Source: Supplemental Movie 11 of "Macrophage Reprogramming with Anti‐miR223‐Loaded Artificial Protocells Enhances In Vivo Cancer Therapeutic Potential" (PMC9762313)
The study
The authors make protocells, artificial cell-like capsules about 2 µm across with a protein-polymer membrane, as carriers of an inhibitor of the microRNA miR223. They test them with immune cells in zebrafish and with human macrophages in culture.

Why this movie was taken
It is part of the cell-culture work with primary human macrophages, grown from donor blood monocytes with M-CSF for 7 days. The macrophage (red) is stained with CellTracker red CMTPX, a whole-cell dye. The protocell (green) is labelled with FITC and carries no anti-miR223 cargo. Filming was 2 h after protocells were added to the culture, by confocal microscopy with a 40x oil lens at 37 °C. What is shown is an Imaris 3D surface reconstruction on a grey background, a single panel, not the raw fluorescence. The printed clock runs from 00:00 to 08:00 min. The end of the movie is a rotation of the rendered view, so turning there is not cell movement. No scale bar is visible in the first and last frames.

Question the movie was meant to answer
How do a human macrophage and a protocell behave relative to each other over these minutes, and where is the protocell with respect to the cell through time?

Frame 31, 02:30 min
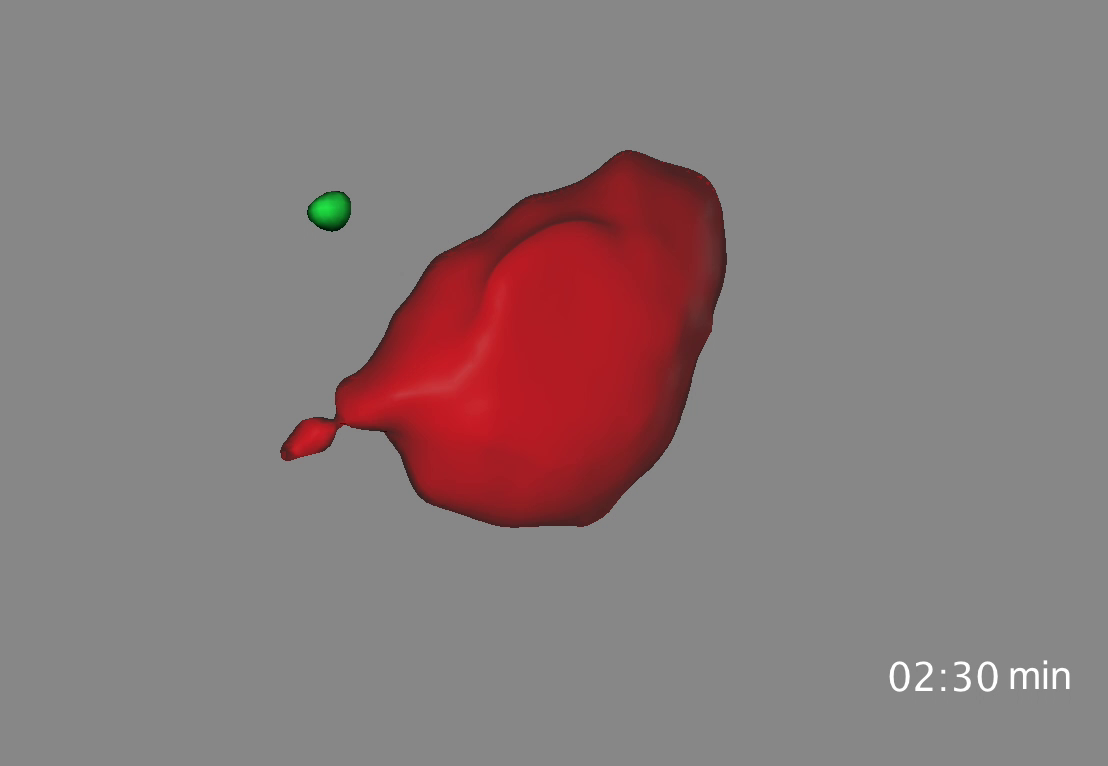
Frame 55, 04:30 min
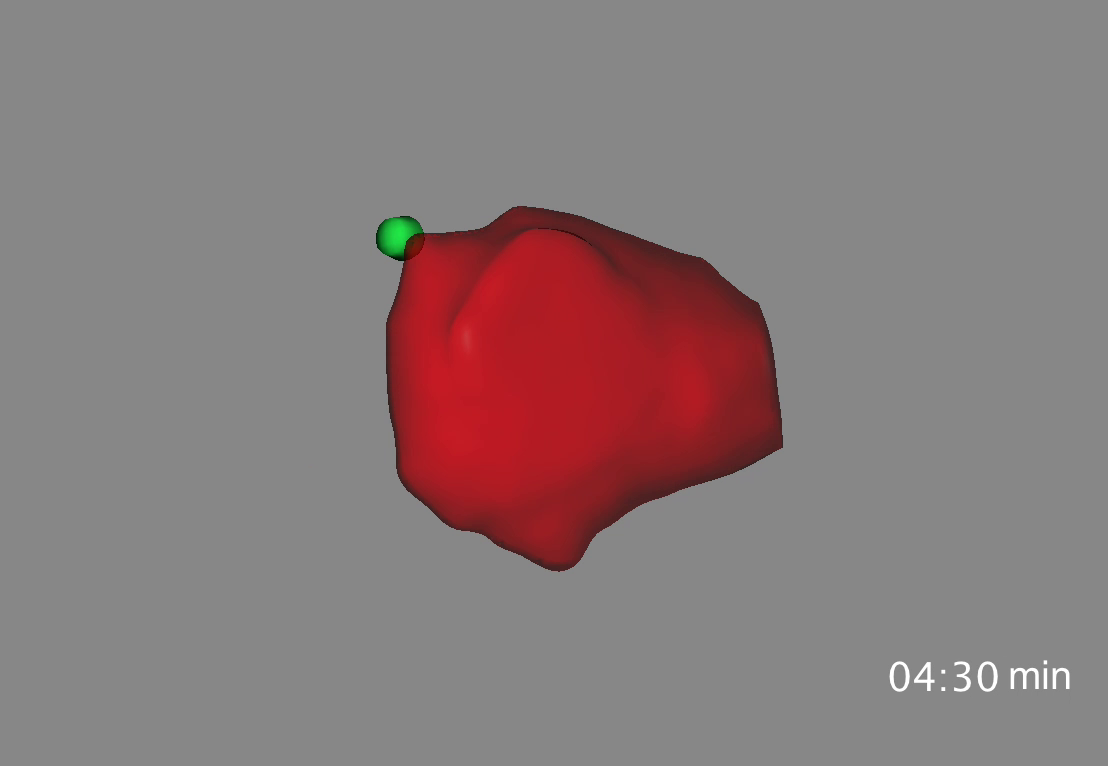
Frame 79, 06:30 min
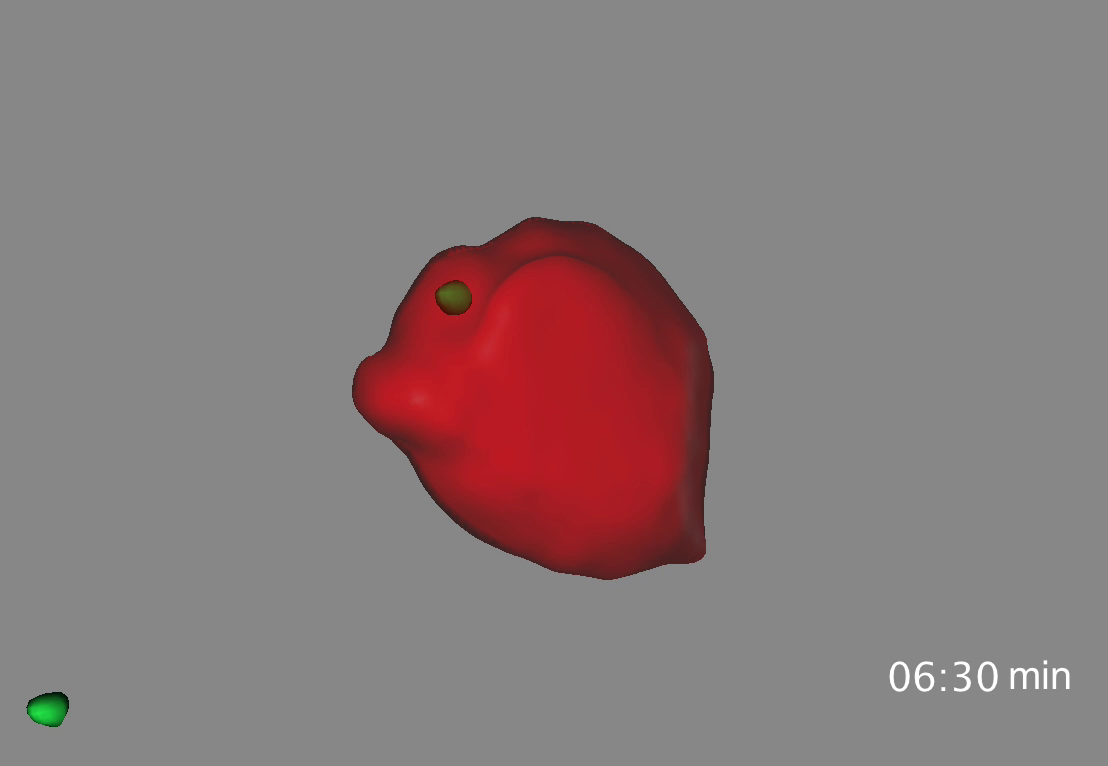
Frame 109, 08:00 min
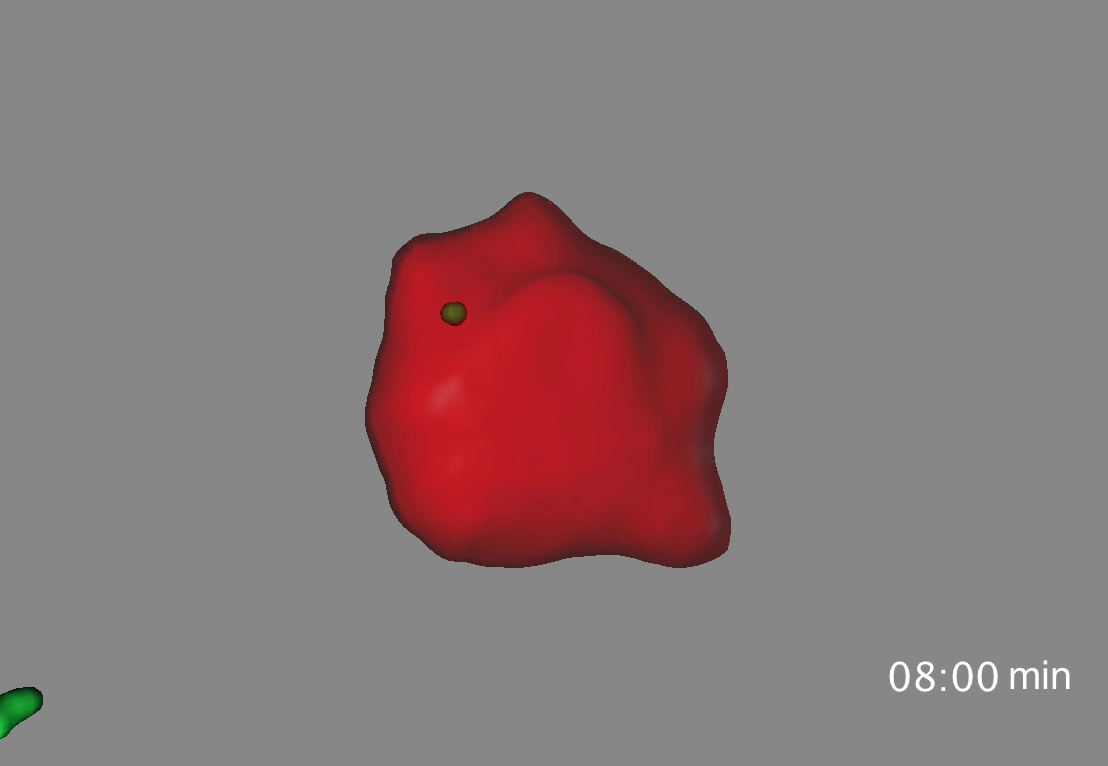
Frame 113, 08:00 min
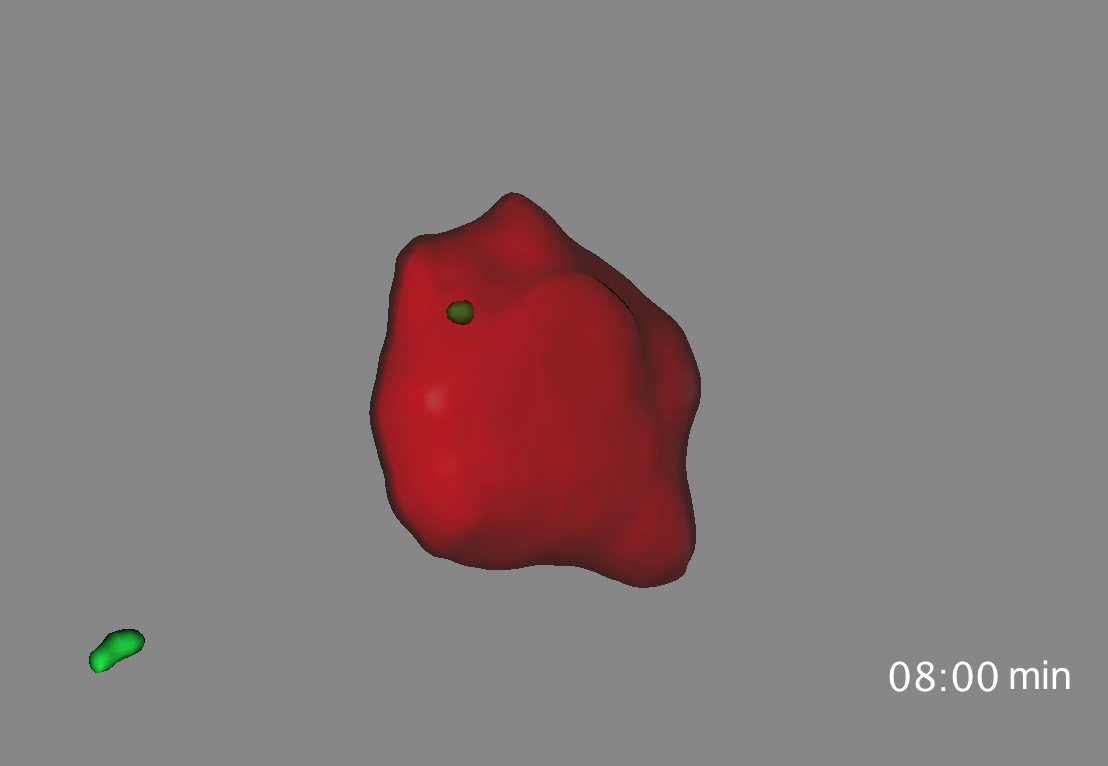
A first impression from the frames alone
Uptake in two steps: cell surface advances over a nearly stationary protocell, then the particle is drawn inward abruptly. Seen: from 04:30 to about 06:00 the FITC protocell barely changes position, while the CellTracker surface covers a small part of it, then about two-thirds, then nearly all. Between 06:00 and 06:30 it moves in by nearly two of its diameters and the pointed corner rounds off. If it were being pulled in steadily, position and coverage should change together. Inference: a membrane-advance (zippering) phase held outside the cell body, then a separate contractile or closure-triggered inward step. Known: Arp2/3 actin and myosin II can act at different stages of phagocytosis. The 30 s sampling limits how abrupt the second step can be called, and coverage is read from a smoothed surface.

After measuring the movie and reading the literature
Particle held at cell tip, then moves in
In one filmed event, a human macrophage held a protocell at a pointed corner for about a minute and a half while more of it came to lie behind the cell surface, then corner and protocell moved inward together within one 30-second gap, by an unknown cause.

A macrophage may hold a particle while its surface spreads around it, or haul it in as it spreads. The reader saw the first, then an abrupt pull. What follows rests on one event in one cell. Three tests come first: no fast raw track or cytoskeletal marker exists, so cause is untested; the only usable comparison, zebrafish Movie S3, did not repeat the inward jump; and the cell makes edge withdrawals this large without a particle in 5 of 15 other intervals.

The sequence itself is there. The movie has 17 volumes 30 s apart. From 04:30 to 06:00 the protocell moves 7-14 px per interval, then 71 px (1.7 diameters), then 2-12 px. Body shift is 7 px, and the step is 71-72 px under 12 of 12 thresholds. Overlap with the red surface goes 0.15, 0.14, 0.56, 0.77, 1.00; its rise from 05:00 holds in 12 of 12 settings, though the 06:00 value varies from 0.41 to 0.82. The rotation shows the particle ends inside.

Other measurements change the meaning. At 04:00 half of the particle already overlapped; it then moved 39 px out with the forming corner and overlap fell. In the big step the cell edge itself withdrew 39 px, so over half of the 'pull' is the corner collapsing with its cargo. Later deepening comes mostly from the edge growing back. Particle area changes threefold, and in S3 particles read half or fully covered and were gone in the next volume, so overlap is not proof of enclosure.

The best reading is protrude, hold, spread, retract (0.5). Chance collapse of the corner is close behind (0.27). A closure-triggered contraction is unsupported (0.1).

The paper reports 3 min from contact to internalisation, and Fig 6C shows the corner stage but skips 05:30-06:30. Fig 2G shows the zebrafish event and Fig S10 bulk uptake. No two-step description was found. The nearest paper opened shows human neutrophils pushing zymosan out before rounding draws it in, over 167 s, with no evidence for a significant myosin II pull; late myosin II force in macrophage cups is reported elsewhere. Left as new is only one example with a new particle. Raw volumes of many events at 1-3 s with a membrane marker would decide.

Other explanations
1) Chance collapse of a corner with a particle stuck to or in it: FOR: retraction of this size in 5 of 15 other intervals, 55% of the step is corner withdrawal, the edge grows back by 08:00. AGAINST: the uptake sector itself retracted that far only once in 16 intervals, straight after overlap became high. Probability 0.27. It differs from the best explanation in cause only, and these data cannot separate them well.
2) Projection or rendering artefact for the coverage trend: FOR: in S3 particles read 0.54 and 1.00 'covered' and were absent in the next volume, through passing behind or loss of the rendered surface; overlap fell 0.50 to 0.15 here; particle area varies threefold. AGAINST: ordered rise with a cap-like boundary, internal final position. Probability 0.15.
3) Fast z motion or a substituted particle between volumes: FOR: free steps of 37-75 px, 30 s gap. AGAINST: no second green object found near the site. Probability 0.05.
4) Stage or whole-cell shift: 7 px registration, 57 px left relative to the centroid. Under 0.03.

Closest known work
Nearest, opened: PMC3029235, human neutrophils: zymosan is pushed out 1.03 +/- 0.3 um, then taken in over 167 +/- 73 s; antibody-coated targets are held while a thin lamella advances. Inward motion attributed to cortical tension and rounding, about 33 nm/s, with no evidence for a significant myosin II pull. Same: outward or held phase, enclosure, inward movement with rounding. Differs: neutrophil, controlled contact, measured tension. Left as new: only one example with a protein-polymer protocell and a human macrophage, and an apparently faster step (at least about 160 nm/s mean in plane; not resolved).
PMC8585483 (opened): macrophage cups, Arp2/3-driven constriction and late myosin II force; does not report this step in the passages read.
PMC5380344 (opened): RhoA rises at the cup just before closure; different targets.
PMC3791455 (opened): macrophage filopodium holds a bacterium, a lamellipodium then engulfs; cites Kress 2007 (filopodia as phagocytic tentacles, not opened).
Abstract only: PMC2991294 (zipper model), PMC11385641 (protocells engulfed by zebrafish macrophages).

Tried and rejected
First colour rule undercounted overlap at 06:00 (0.54) by taking dim green under red as exposed; replaced (0.77), then varied over 12 settings. Stage or cell drift as the cause of the step: rejected. Steady inward movement from 04:30: rejected at 30 s resolution. Uniqueness of the corner withdrawal: tested against all edges and intervals and not supported. Repeat in S3: not found. S5 and S10: too coarse. A paper on proteinosome uptake kinetics in macrophages: not found in one search.

